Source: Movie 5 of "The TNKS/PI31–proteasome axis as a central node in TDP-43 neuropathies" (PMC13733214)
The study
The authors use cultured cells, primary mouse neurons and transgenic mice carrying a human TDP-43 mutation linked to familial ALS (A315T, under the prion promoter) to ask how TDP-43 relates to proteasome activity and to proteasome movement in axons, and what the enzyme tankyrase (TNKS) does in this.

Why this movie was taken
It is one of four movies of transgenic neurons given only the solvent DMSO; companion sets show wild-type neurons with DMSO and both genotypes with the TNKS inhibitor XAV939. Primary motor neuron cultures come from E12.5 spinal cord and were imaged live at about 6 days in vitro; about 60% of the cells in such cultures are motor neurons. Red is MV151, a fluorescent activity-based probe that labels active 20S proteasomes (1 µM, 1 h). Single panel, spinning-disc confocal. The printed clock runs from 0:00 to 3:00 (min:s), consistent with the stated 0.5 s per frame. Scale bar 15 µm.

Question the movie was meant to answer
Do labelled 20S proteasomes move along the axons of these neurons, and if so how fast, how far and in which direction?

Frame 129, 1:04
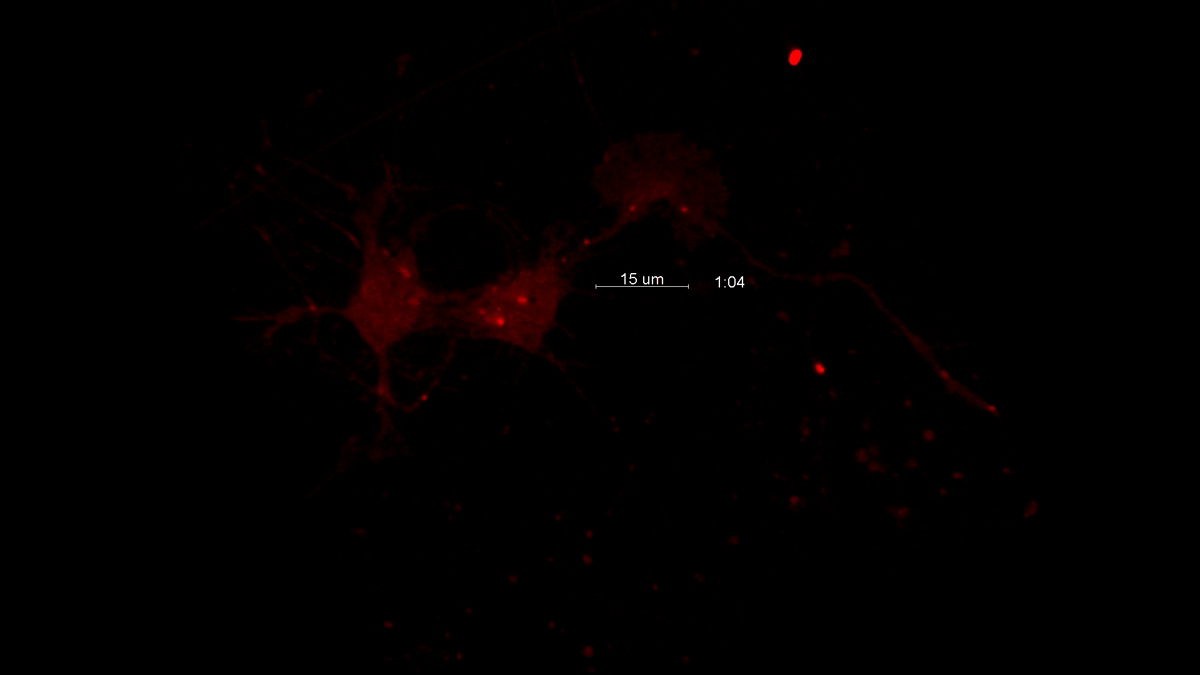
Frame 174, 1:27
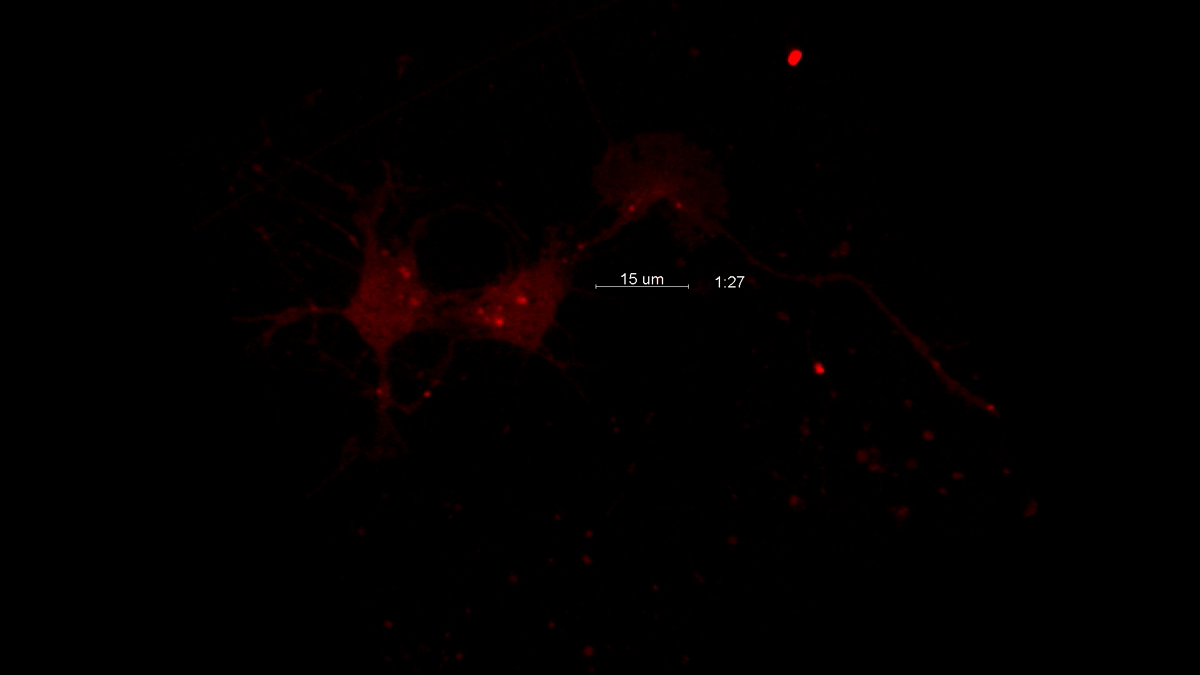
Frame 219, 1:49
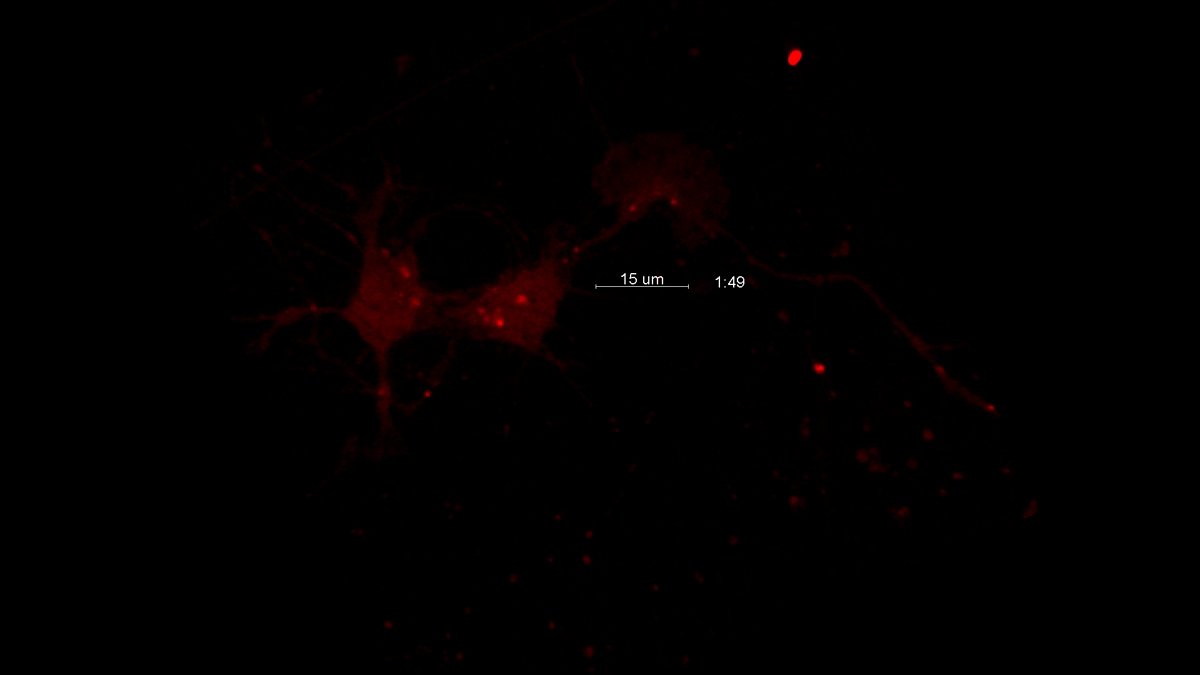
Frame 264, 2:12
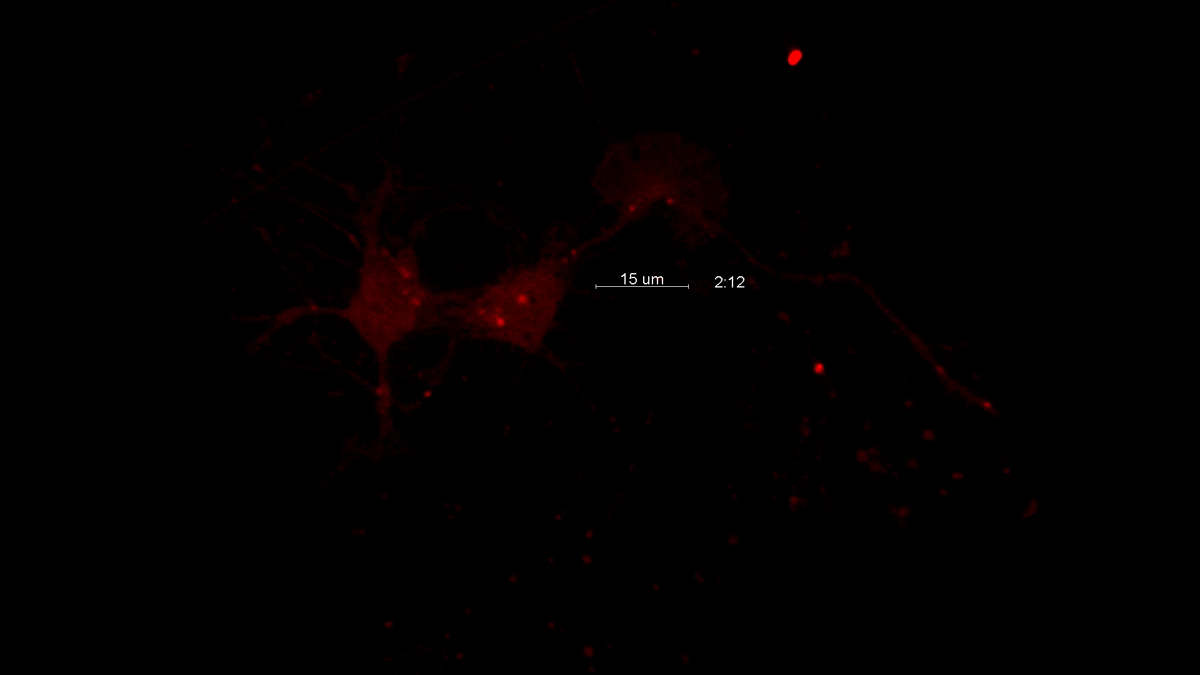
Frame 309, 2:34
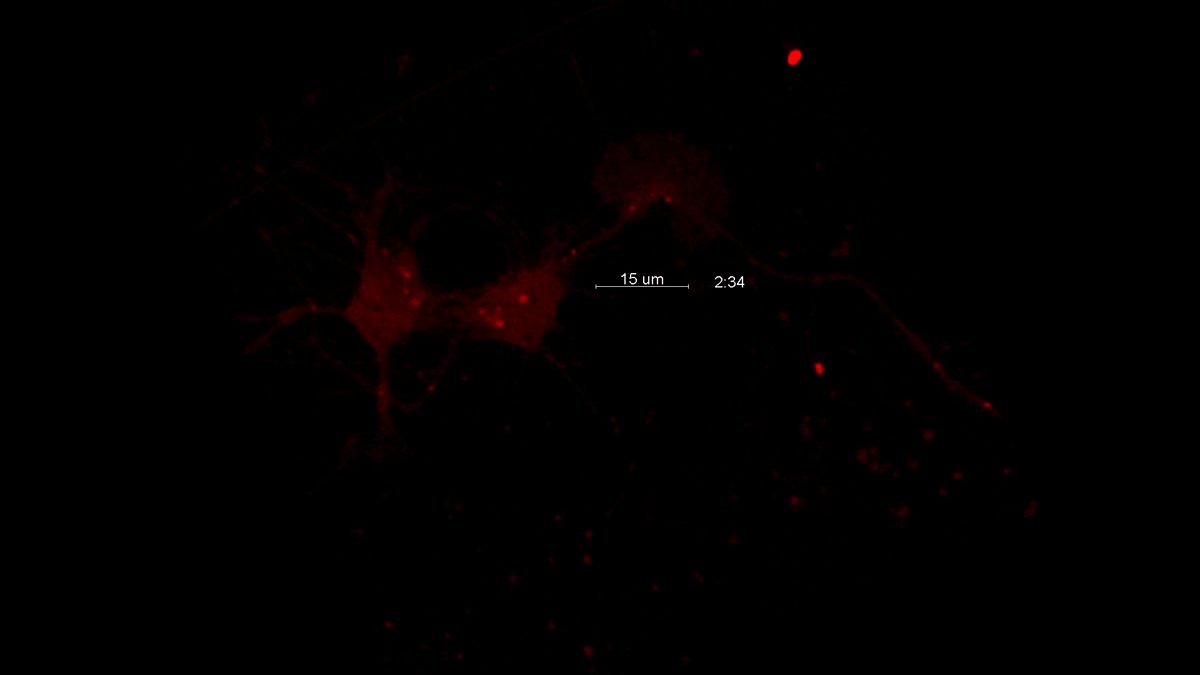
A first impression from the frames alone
The distal cluster slips outward just as a dim cargo separates from it and runs inward. Seen (frame-by-frame notes): the distal punctum slips about 1 µm toward the far end at about 1:36-1:45, and a dim cargo leaves the same place at about 1:40, covering 4-5 µm toward the lamella by 1:49. Inference: opposite movement at one spot argues against whole-neurite drift or shortening. It could be a passing collision, a split in which a small part leaves with inward-directed motors while the rest relaxes outward, or motor exchange between cargos. A fainter trace approaching until about 1:31 favours passing, but does not exclude fission. Fission would mean that large MV151 clusters can release smaller mobile carriers.

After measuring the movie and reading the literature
A dim proteasome spot passes a bright one
In one mutant mouse neuron, a faint proteasome-labelled spot probably travels inward past a bright, nearly parked spot and carries on toward the cell, while the bright spot slips a little less than a micrometre the other way.

The measurement that should decide between passing and fission does not decide. At matched positions the bright punctum is 0.84 ± 0.045 as bright late as early, by aperture, 0.88 by fit and 0.98 by peak; bleaching references run from 0.76 to 0.96. The dim cargo carries only about 12% of the punctum's light, which compressed video cannot resolve. What follows therefore rests on tracks.

The first reader saw correctly. Along the process to the right of the lamella, the inner of two bright puncta shifts outward by about 0.8 µm between about 1:36 and 1:49, while the branch and swellings beside it stay within 0.16 px. At about 1:37-1:38 a dim cargo emerges from its inner side and runs toward the lamella at about 0.3 µm/s, 4 µm by 1:49 and about 17 µm by frame 350. Whole-process drift is excluded. The outer punctum is at the field edge, so the 'far end' is only the end of the picture.

In 1 of 1 event, a dim spot was already approaching from outside, at position 223 until frame 162 and about 196 by frame 187. Its score, 29.7, exceeds all 2343 shifted paths (maximum 17.6), but the path was chosen by eye, and with a refitted null the tail fraction is only 0.045. Brightness is similar on the two sides (271; 226-253). Passing is the simplest reading, about 78%; fission (12%) and exchange (8%) remain open.

Whether the passer moves the bright punctum is untested as a cause. Against it: the punctum slips outward again near frames 311-325 with the cargo some 15 µm away, and of 11 measured crossings in wild-type Movie 1, nine shifted with the passer and two against it by at most 0.18 µm; six of the 11 are technically clean. For it: in transgenic Movie 6 a bright resident accelerates outward while dimmer cargos cross inward (0.056 to 0.203 µm/s), although its drift began before contact. Genotypes cannot be compared on these numbers.

The source paper describes stationary, oscillatory and motile puncta, and the passages read do not treat encounters. All supplementary pages were viewed; the main figures could not be. Parked cargos impeding, and being bypassed by, moving ones is established for axons (PMC6823667). What is left is a likely example of unequal MV151 puncta passing. Uncompressed data with a tagged 20S subunit and a second colour would settle it.

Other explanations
1. Fission of A (about 12%). For: the dim track is clearest after contact; the two separate in opposite directions; A's late brightness lies between the passing and fission predictions. Against: an incoming dim spot of equal brightness, and no drop in the 24 s after separation.
2. Exchange or brief fusion, with an equal-sized cargo leaving (about 8%). Not separable in one colour.
3. Passer displaces A by recoil or motor exchange (about 25%, compatible with passing). For: timing within seconds; in transgenic Movie 6 a bright resident speeds up outward while dimmer inward cargos cross it (0.056, 0.094, 0.203 µm/s over frames 90-125, 125-150, 150-168). Against: that resident was already drifting outward at 0.05 µm/s well before contact; 11 wild-type crossings gave 9 shifts with the passer (up to 0.30 µm) and 2 against it (0.14 and 0.18 µm).
4. Whole-neurite motion, stage drift or focus (under 3%): landmarks fixed.
5. Overlap or compression bias for the whole slip (under 5%): it lasts about 60 frames after the cargo has gone, though part of the step at frame 205 is a compression jump.

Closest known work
Nearest opened: PMC6823667 (review, passages read): stationary cargos impede moving cargos of any type in axons, and cargos bypass obstacles by several motors or track switching. Same: a moving cargo meets a parked one. Differs: not MV151 puncta; the passages read do not describe displacement of the parked cargo.
PMC10645962 (opened, passages): label-free tracking in cells; head-on collisions with reversals, jams, tandem movement. Differs: no proteasome label.
PMC13733214 (source, opened): same movie and probe; oscillatory and motile puncta, no encounters in the passages read.
PMC4695265 (Che, Chowdary and Cui 2016): not openable; title only, 'Cargos slow down when crossing stationary organelles', from a reference list.
Left as new: only that MV151 puncta of unequal brightness apparently pass one another in one process.

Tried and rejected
Drift or neurite shortening: rejected. Intensity test of fission: tried, inconclusive, so an earlier statement that A shows no lasting loss is withdrawn. Origin of the dim cargo at B: not significant and untestable with the masked template. Crossing count corrected from 9 to 11. In these 11, intensity fits were unstable for the punctum at 61 and at the first two crossings of the punctum at 203 (for example 4527 before, 2430 after), so brightness there was not used; position shifts for those five are also less secure, leaving six cleaner crossings, with shifts of 0.02-0.25 µm. Movie 4: an arriving cargo meets a resident that had drifted toward it near frame 225 and one visible track leaves; merging and co-running were not separated. Movies 6 and 8: tracks that diverge from one place are seen at the start of Movie 6 and near frames 180-240 of Movie 8; these could be separations and were not resolved. A file-label error was corrected: MOESM12 is transgenic Movie 8, not an XAV939 movie. No XAV939 movie was opened.

